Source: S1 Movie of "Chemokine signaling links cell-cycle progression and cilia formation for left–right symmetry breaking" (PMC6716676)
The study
The authors examine whether the chemokine receptor Cxcr4a has a role in left-right asymmetry. They compare wild-type and cxcr4a mutant embryos, looking at dorsal forerunner cells and the organ they form, Kupffer's vesicle (KV), a transient ciliated vesicle at the posterior end of the notochord.

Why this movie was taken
It is the wild-type, untreated-genotype reference for a bead-tracking test of fluid in KV; a separate movie shows the mutant. Red fluorescent beads (1 µm diameter) were injected into KV at the 6-somite stage. The living Tg(sox17:GFP) embryo was then embedded in low-melting agarose and imaged by confocal microscope at the 10-somite stage. Green is GFP, used to mark KV cells; red is the beads; grey appears to be a transmitted-light image. Single panel, dorsal view, anterior to the top. 70 frames, 778 by 778 pixels. No clock or scale bar is seen in the frames supplied, and the frame interval is not stated.

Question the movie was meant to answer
Do beads in KV of a wild-type embryo move, and if so, how?

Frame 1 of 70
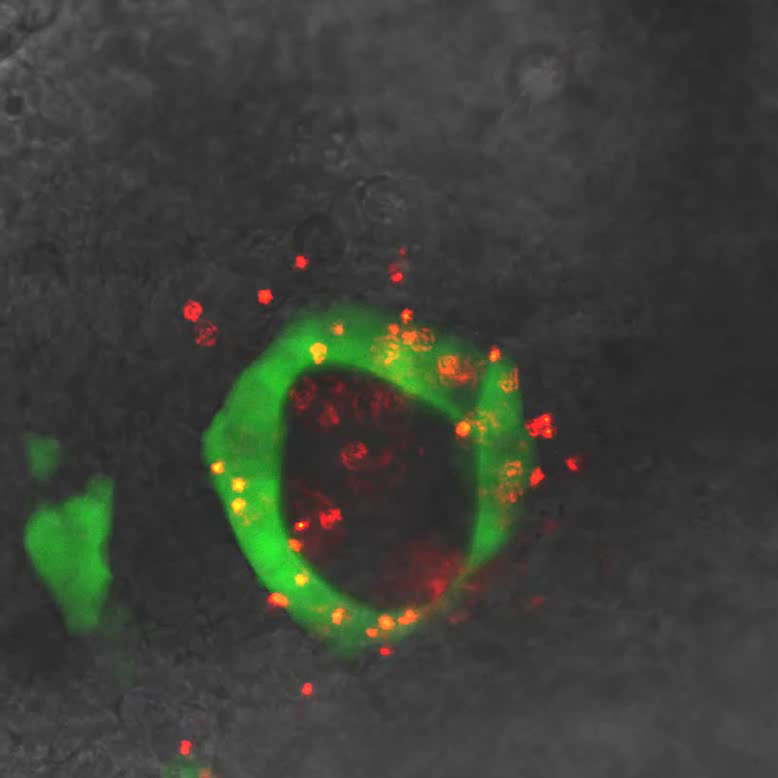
Kupffer's vesicle is the zebrafish left-right organiser, a closed epithelial sac derived from dorsal forerunner cells. From other work, most of its lining cells extend a motile cilium into the lumen. The tilted, rotating cilia together drive a counterclockwise flow in dorsal view, and because cilia are denser anteriorly, the flow is stronger there and runs leftward. Lining cells respond to this asymmetry, dand5 falls on the left, and Nodal signalling turns on in the left lateral plate mesoderm. The cilia are unlabelled here, so the injected beads must report whether they move fluid: directed flow should carry free beads along shared curved paths, whereas without it they should only jitter or drift.

At the 10-somite stage this vesicle has already inflated: sox17:GFP-positive cells form an essentially continuous wall around one GFP-free lumen. The GFP-positive cells to its left are probably endoderm, which also expresses sox17. Several beads lie over the lumen, many blurred and so probably out of the focal plane; these are the potential flow tracers. Others overlap the wall, perhaps stuck, internalised or above or below it, and some lie outside, probably spilled at injection; these can serve as stationary references. One frame cannot yet show flow.

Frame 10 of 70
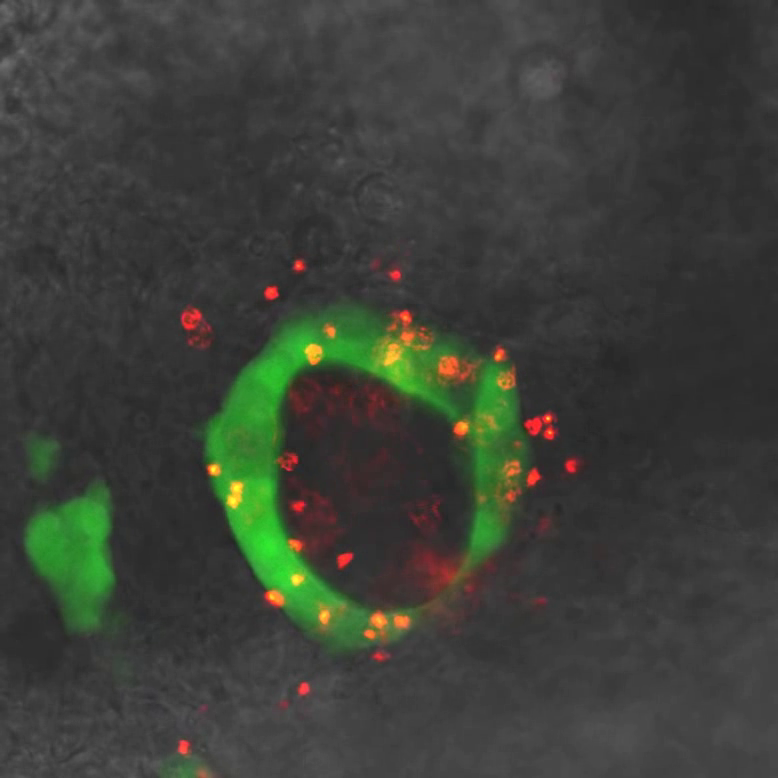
The fluid inside Kupffer's vesicle is moving: free beads in the lumen change position between sampled frames by a large fraction of its width, while beads in the wall or outside it barely shift. The vesicle keeps its shape, so neither tissue movement nor specimen drift explains this.

Individual beads move too far to follow with certainty. Between frames 9 and 10, for example, one bead may pass from the anterior lumen to the left wall and another from the left side to the posterior lumen, but the nearest bead in the next frame need not be the same one. Taken together, the free beads advance around the lumen in order, by roughly 130° counterclockwise per frame, which cannot be told from 230° clockwise. This orderly advance fits a shared ciliary circulation better than Brownian jitter, though the cilia are not seen, the sample is small and the unknown frame interval prevents a speed estimate. Known KV flow favours the counterclockwise reading. Sharp beads come and go, probably by crossing the focal plane.

Correcting my first note, most of the blurred signal over the lumen stays put, so it probably comes from beads stuck to the roof or floor; the sharper, moving beads are the useful tracers.

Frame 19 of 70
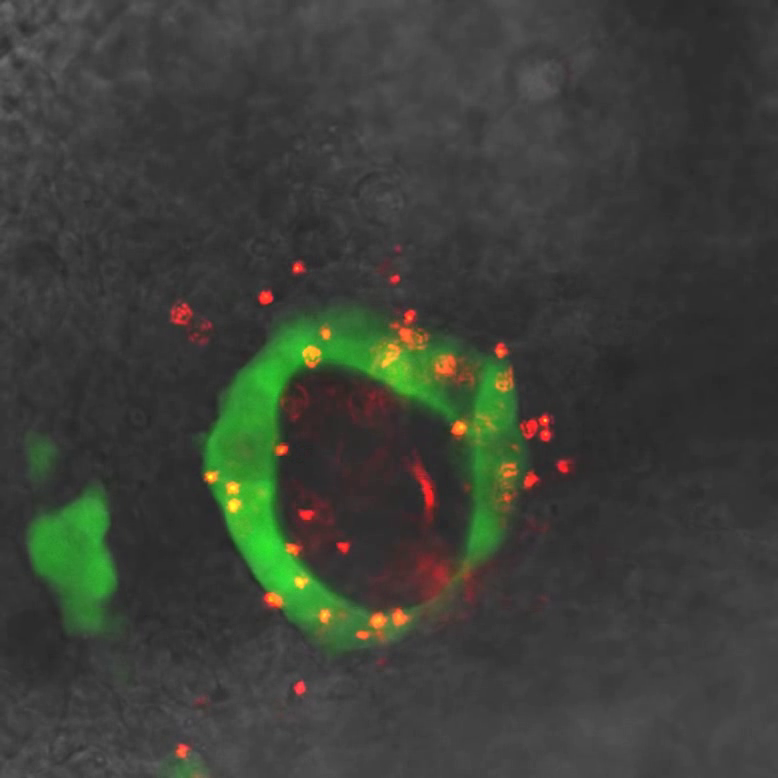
Circulation, probably driven by cilia, continues in Kupffer's vesicle, since the free beads keep moving around the lumen while beads in the wall hardly move. Beads outside the vesicle creep by only a small fraction of the lumen's width, probably as the surrounding tissue shifts.

Bead by bead, the path stays uncertain. Over frames 15 to 17, one bead could pass from the anterior-left corner along the left wall to the posterior-left, but another match would serve as well. As a population, the beads still advance in order by about 125° counterclockwise, or equally 235° clockwise, per frame, and by about twice that over two frames, which random motion would not produce.

In frame 19 a bead in the right half of the lumen is drawn into a long arc roughly parallel to the epithelium, so it probably moved during the scan. Fluid there is therefore probably carried tangentially around the vesicle, which Brownian jitter would not produce. A bead at the left wall is stretched along it in frame 11. The shapes alone do not reveal direction, and scan distortion makes their length a poor guide to speed, so stronger anterior flow remains untested.

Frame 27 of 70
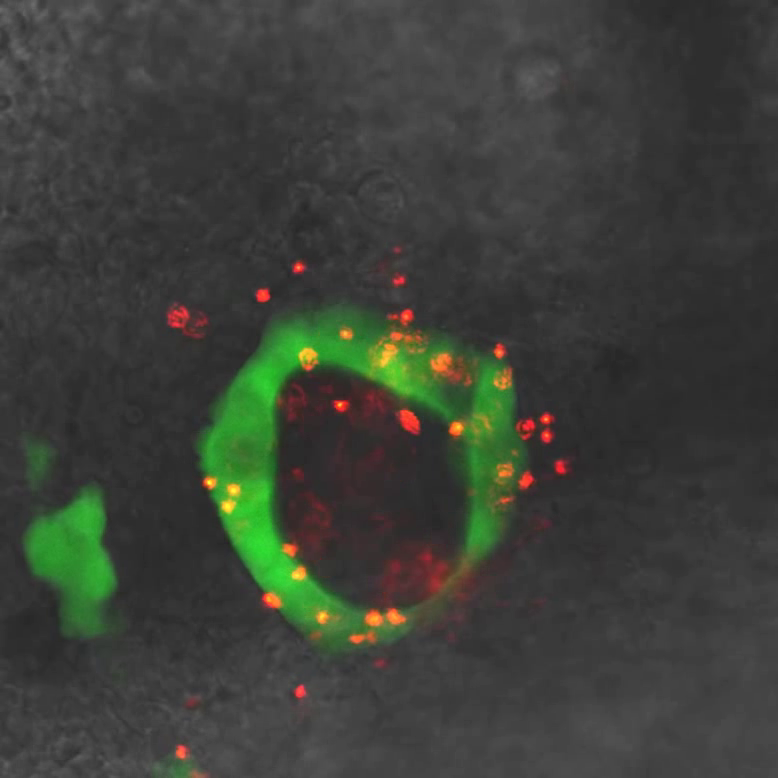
Kupffer's vesicle is still circulating its fluid, and the beads keep their orderly advance of about 125° counterclockwise, or equally 235° clockwise, per frame. Single matches remain provisional. Between frames 22 and 23, two beads could pass from the anterior and left sides toward the posterior-left. Between frames 26 and 27, a bead right of mid-lumen could have moved anteriorly, but that step is much shorter than the usual one and may join two different beads.

In frame 24 a bead is smeared along the anterior wall, so fluid there is probably carried tangentially too, as on the right side earlier. Together these fit many cilia driving one shared vortex rather than separate local currents, though the cilia are unseen and stronger anterior flow is still untested.

Transport is not uniform for every bead: one holds its place beside the right wall in frames 23 and 24 and is gone by frame 25. It was probably briefly caught at the epithelium or in slow fluid near it, then released or carried out of focus. The epithelium is not perfectly still either: the bead signal over the anterior wall, which had drifted slowly leftward with its neighbours, shifts abruptly rightward between frames 26 and 27 by about a tenth of the lumen's width. A cell movement could do this, or a second bead coming into focus.

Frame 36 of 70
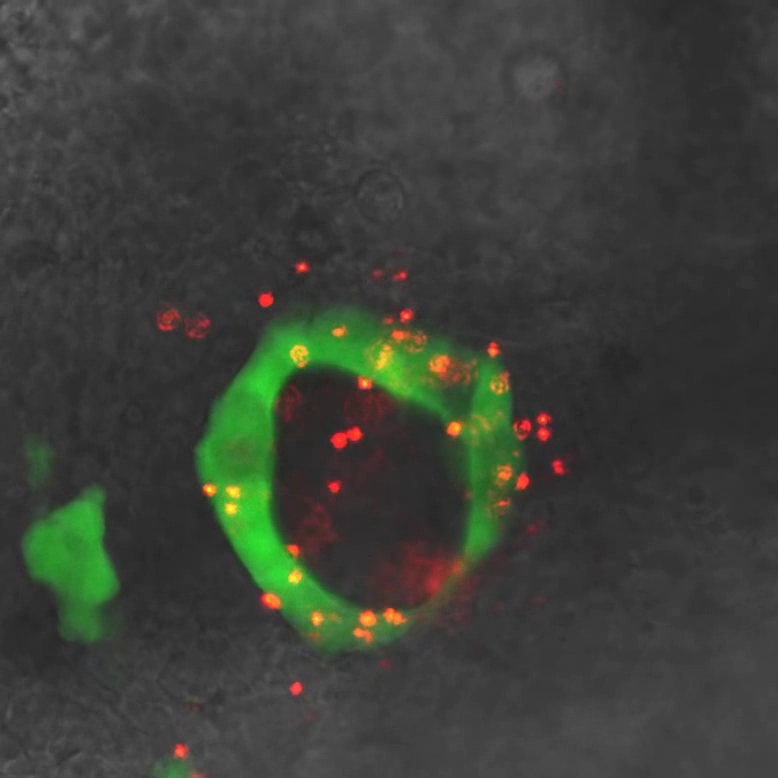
Kupffer's vesicle keeps its fluid circulating, still without visible change in its wall or lumen shape, so the flow is sustained over the movie so far. Across these 36 frames the free beads advance by about 140° counterclockwise, or 220° clockwise, from one frame to the next, and by about double that over two. A rotation with a steady rate would give this regular step; jitter or separate eddies would not. It is also too large for nearest-bead matching, so the apparent passage of an anterior-left bead to the left wall and then the posterior-left by frame 30, or of a right-side bead to the anterior wall from 35 to 36, may join different beads. Counterclockwise is the shorter of the two readings and the one expected from other work.

A bead at the anterior-left wall, in contrast, apparently advances only a short way from frame 29 to 30, probably slowed by drag or brief contact near the epithelium, unless a second bead has taken its place. Another bead is smeared beside the right wall in frame 33, again suggesting motion during the scan.

By frame 36 several sharp beads lie well inside the lumen, so transport is not confined to the wall; out-of-plane movement probably brings some into focus. Stronger anterior flow remains untested.

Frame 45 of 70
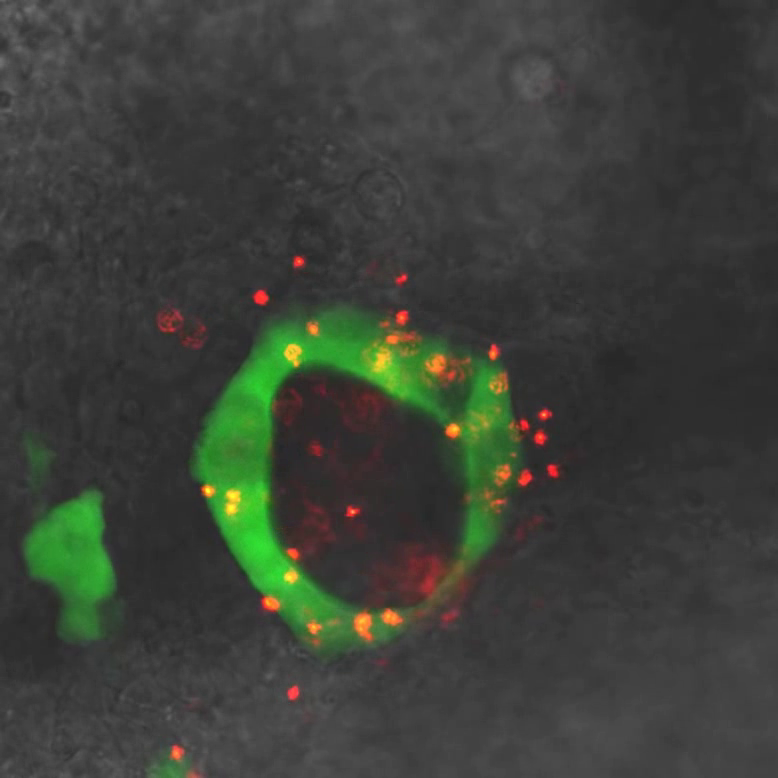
Kupffer's vesicle keeps circulating its fluid. Two beads lie side by side left of mid-lumen in frame 36, and two lobed bodies appear in the posterior lumen in frame 37, which might be such a pair. The pair cannot be followed further: none is seen among the lumen beads in frame 38, and the body right of the midline in frame 39 is a single bead stretched along the direction of travel. A stuck doublet therefore does not settle the direction. Several beads cluster at the left wall in frame 41 and one is posterior in frame 42, an order that a counterclockwise turn would give. Direction still rests on reading the usual step between frames, close to 145°, as counterclockwise rather than as the complementary clockwise turn.

Only one sharp bead and one faint one remain in the lumen by frame 45. The flow probably has not stopped: beads still change position, and others have likely left the focal plane.

A bead over the anterior wall glides leftward from frame 36 to 44, well beyond its neighbours' drift, and then keeps pace with them again. This returns it almost to its place before the abrupt rightward shift between frames 26 and 27. Such slow, smooth movement is unlike luminal flow; a cell above, below or within the wall is probably carrying it.

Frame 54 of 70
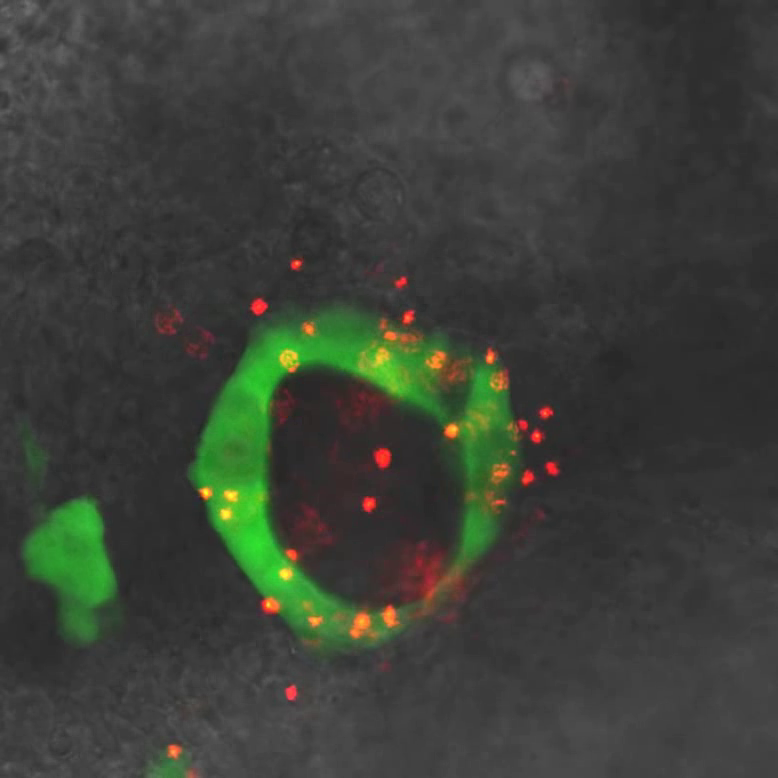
Kupffer's vesicle keeps circulating its fluid, and the beads now hint at the structure of a single vortex. One or two beads stay near mid-lumen through most frames from 45 to 54, shifting only modestly, although their identity is uncertain. Meanwhile, beads at the rim change place widely, and one is smeared parallel to the right wall in frame 51. Cilia driving fluid around the wall would produce this: a bead near the rotation axis goes almost nowhere while outer beads sweep around. The absence of central beads in frames 48 and 53 probably reflects movement out of focus.

Direction remains open in this sampling. A bead at the left wall in frame 47 could reach the posterior-left by frame 48, counterclockwise. But nearest matches at the left, anterior and anterior-right sides in frames 47 to 49, then the right wall by 51, run clockwise. Neither short match has the length of the usual step, which over the whole movie so far is about 145° counterclockwise or 215° clockwise. Nearest matches can therefore point the wrong way, as a wheel seems to on film. Known KV flow favours counterclockwise, but this sampling cannot prove it.

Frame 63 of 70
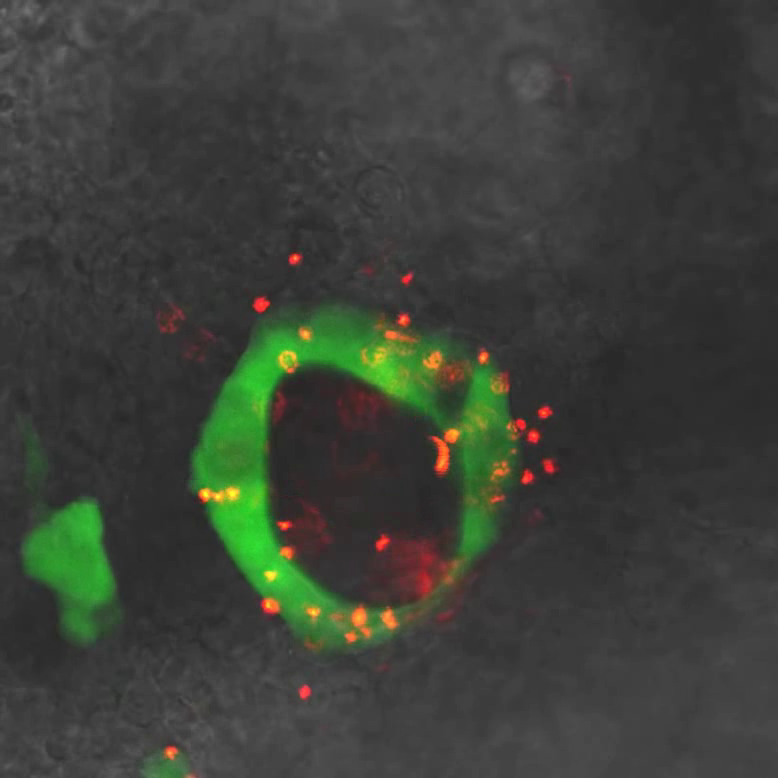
Kupffer's vesicle is still circulating its fluid, and the shapes of the moving beads now suggest that opposite sides flow in opposite directions. In frame 63 a bead beside the right wall is drawn into a long arc, as on the right side in frames 19, 33 and 51, while left-side beads in frames 57, 61, 62 and 63 look flattened. Over the movie so far, moving beads on the right are typically about 1.35 times as long, head to tail, as they are wide, those on the left about 0.8 times, and stuck beads about as long as wide. Beads on the anterior and posterior sides slant in opposite senses. A line-by-line scan stretches a bead moving with its slow sweep, compresses one moving against it and slants one crossing it, so all four sides fit one vortex better than random jitter. A sweep from anterior to posterior would make this turn clockwise, the reverse sweep counterclockwise; neither the sweep nor any later image rotation is known, so counterclockwise still rests mainly on other work.

The two mid-lumen beads of frame 54 are no longer clearly there by frame 55, though single beads return to mid-lumen in 56 and 59, so no bead sits permanently at a rotation axis. Three beads in the left wall rearrange from a triangle into a row, mostly between frames 54 and 60, probably carried by shifting cells, while the vesicle keeps its shape.

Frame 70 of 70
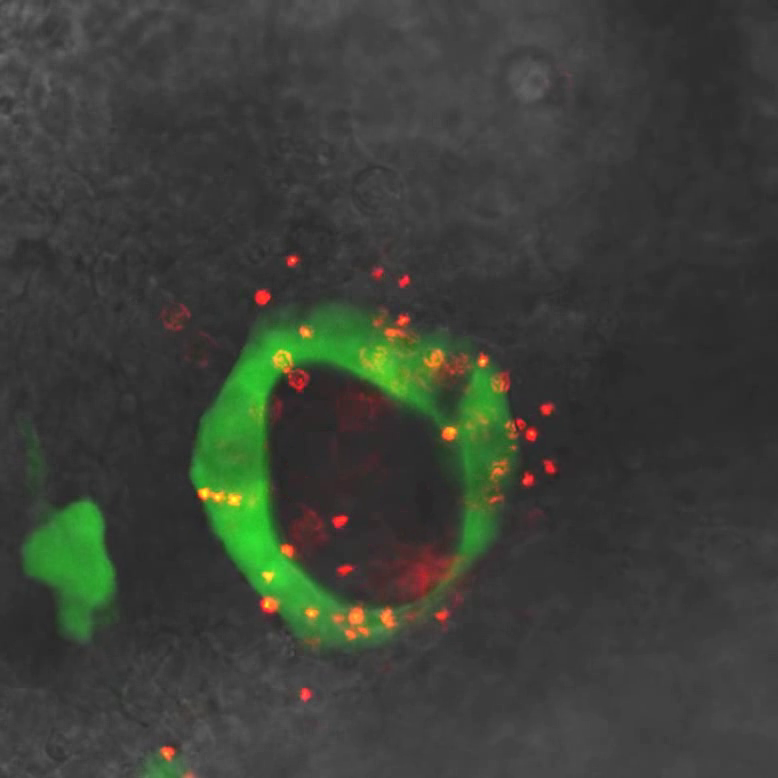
Kupffer's vesicle is still circulating its fluid when the movie ends: free beads change place across the lumen while wall beads and the epithelium hold nearly still. Some possible matches run counterclockwise, from the right wall to the anterior-left between frames 63 and 64, on to the posterior-left by 65, and for two left-wall beads, to the posterior side from 68 to 69. From 69 to 70, however, the nearest match for the posterior pair is clockwise. Over all 70 frames the beads advance by about 150° counterclockwise per frame, or equally 210° clockwise, so direction remains unproven while ordered rotation does not.

Bead shapes again support opposite flow on opposite sides: one by the right wall is lengthened along it in frame 65, while left-side beads are flattened in 68.

The movie's answer is that wild-type beads are carried in sustained circulation, probably by rotating cilia, which this experiment does not show. Stronger anterior flow remains untested, as does the downstream response of dand5 and Nodal. Whether Cxcr4a is needed depends on the mutant movie.

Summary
Kupffer's vesicle is an epithelial sac. From other work, its lining cells rotate motile cilia and drive a counterclockwise flow that is stronger anteriorly [PMC4980428, PMC10361723]; this lowers dand5 on the left and permits left-sided Nodal signalling. Only the fluid transport could be tested here. From frame 1, sox17:GFP cells enclose one inflated lumen, whose size and shape stay nearly constant to frame 70. Free beads change place across it by frame 10 and throughout the sampled movie, while wall beads barely move, apart from slow creep. The free beads advance around the lumen in order, by about 150° counterclockwise or equally 210° clockwise per frame, and by about double that over two frames. Moving beads are lengthened on the right (frames 19, 33, 51 and 63), flattened on the left (57, 61, 63 and 68) and slanted oppositely on the anterior and posterior sides, while stuck beads are not. The vesicle therefore very probably sustained one shared vortex. With no clock, neither speed nor circuit time can be given.

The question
Yes, beads in this wild-type vesicle move; that part is answered clearly. Free beads change position while wall beads and the epithelium hold nearly still, so neither drift nor tissue movement explains it. How they move is answered partly. The ordered advance and the bead shapes on all four sides support one directed rotation over Brownian jitter. Its sense is not settled: beads go too far between frames for nearest matches to show it (some run clockwise, as in frames 47 to 51 and 69 to 70), and the shapes give a direction only if the scan's sweep is known. Counterclockwise is the shorter reading and the one expected from other work. Stronger anterior flow and the role of cilia are not shown. In the companion cxcr4a mutant movie the few beads at the lumen stay almost in place, but some may be stuck and its frame interval is also unknown, so one embryo of each kind cannot by itself establish what Cxcr4a does.

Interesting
First, beads overlapping the wall shift slowly relative to each other. Three on the left go from a triangle (frame 1) to a row, mostly between frames 54 and 60. One over the anterior wall shifts abruptly rightward between frames 26 and 27 and glides back leftward from 36 to 44. Internalised beads may be carried by cells that are changing shape or trafficking them; the abrupt shift could instead be a second bead entering focus. The movement is fairly sure, the cause is not; membrane-labelled z-stacks would test it.

Second, the posterior-right wall looks thin and dim throughout, with persistent blurred bead signal across it. It could be flattened epithelium, a tilted optical section or the injection site. This is a guess; 3D imaging before and after injection would separate these.

Third, some beads seem to linger beside the wall (frames 23 to 24 and 29 to 30), which could mean slow near-wall fluid or brief adhesion. Confidence is low, since different beads could mimic a pause; fast imaging with passivated beads would test it.

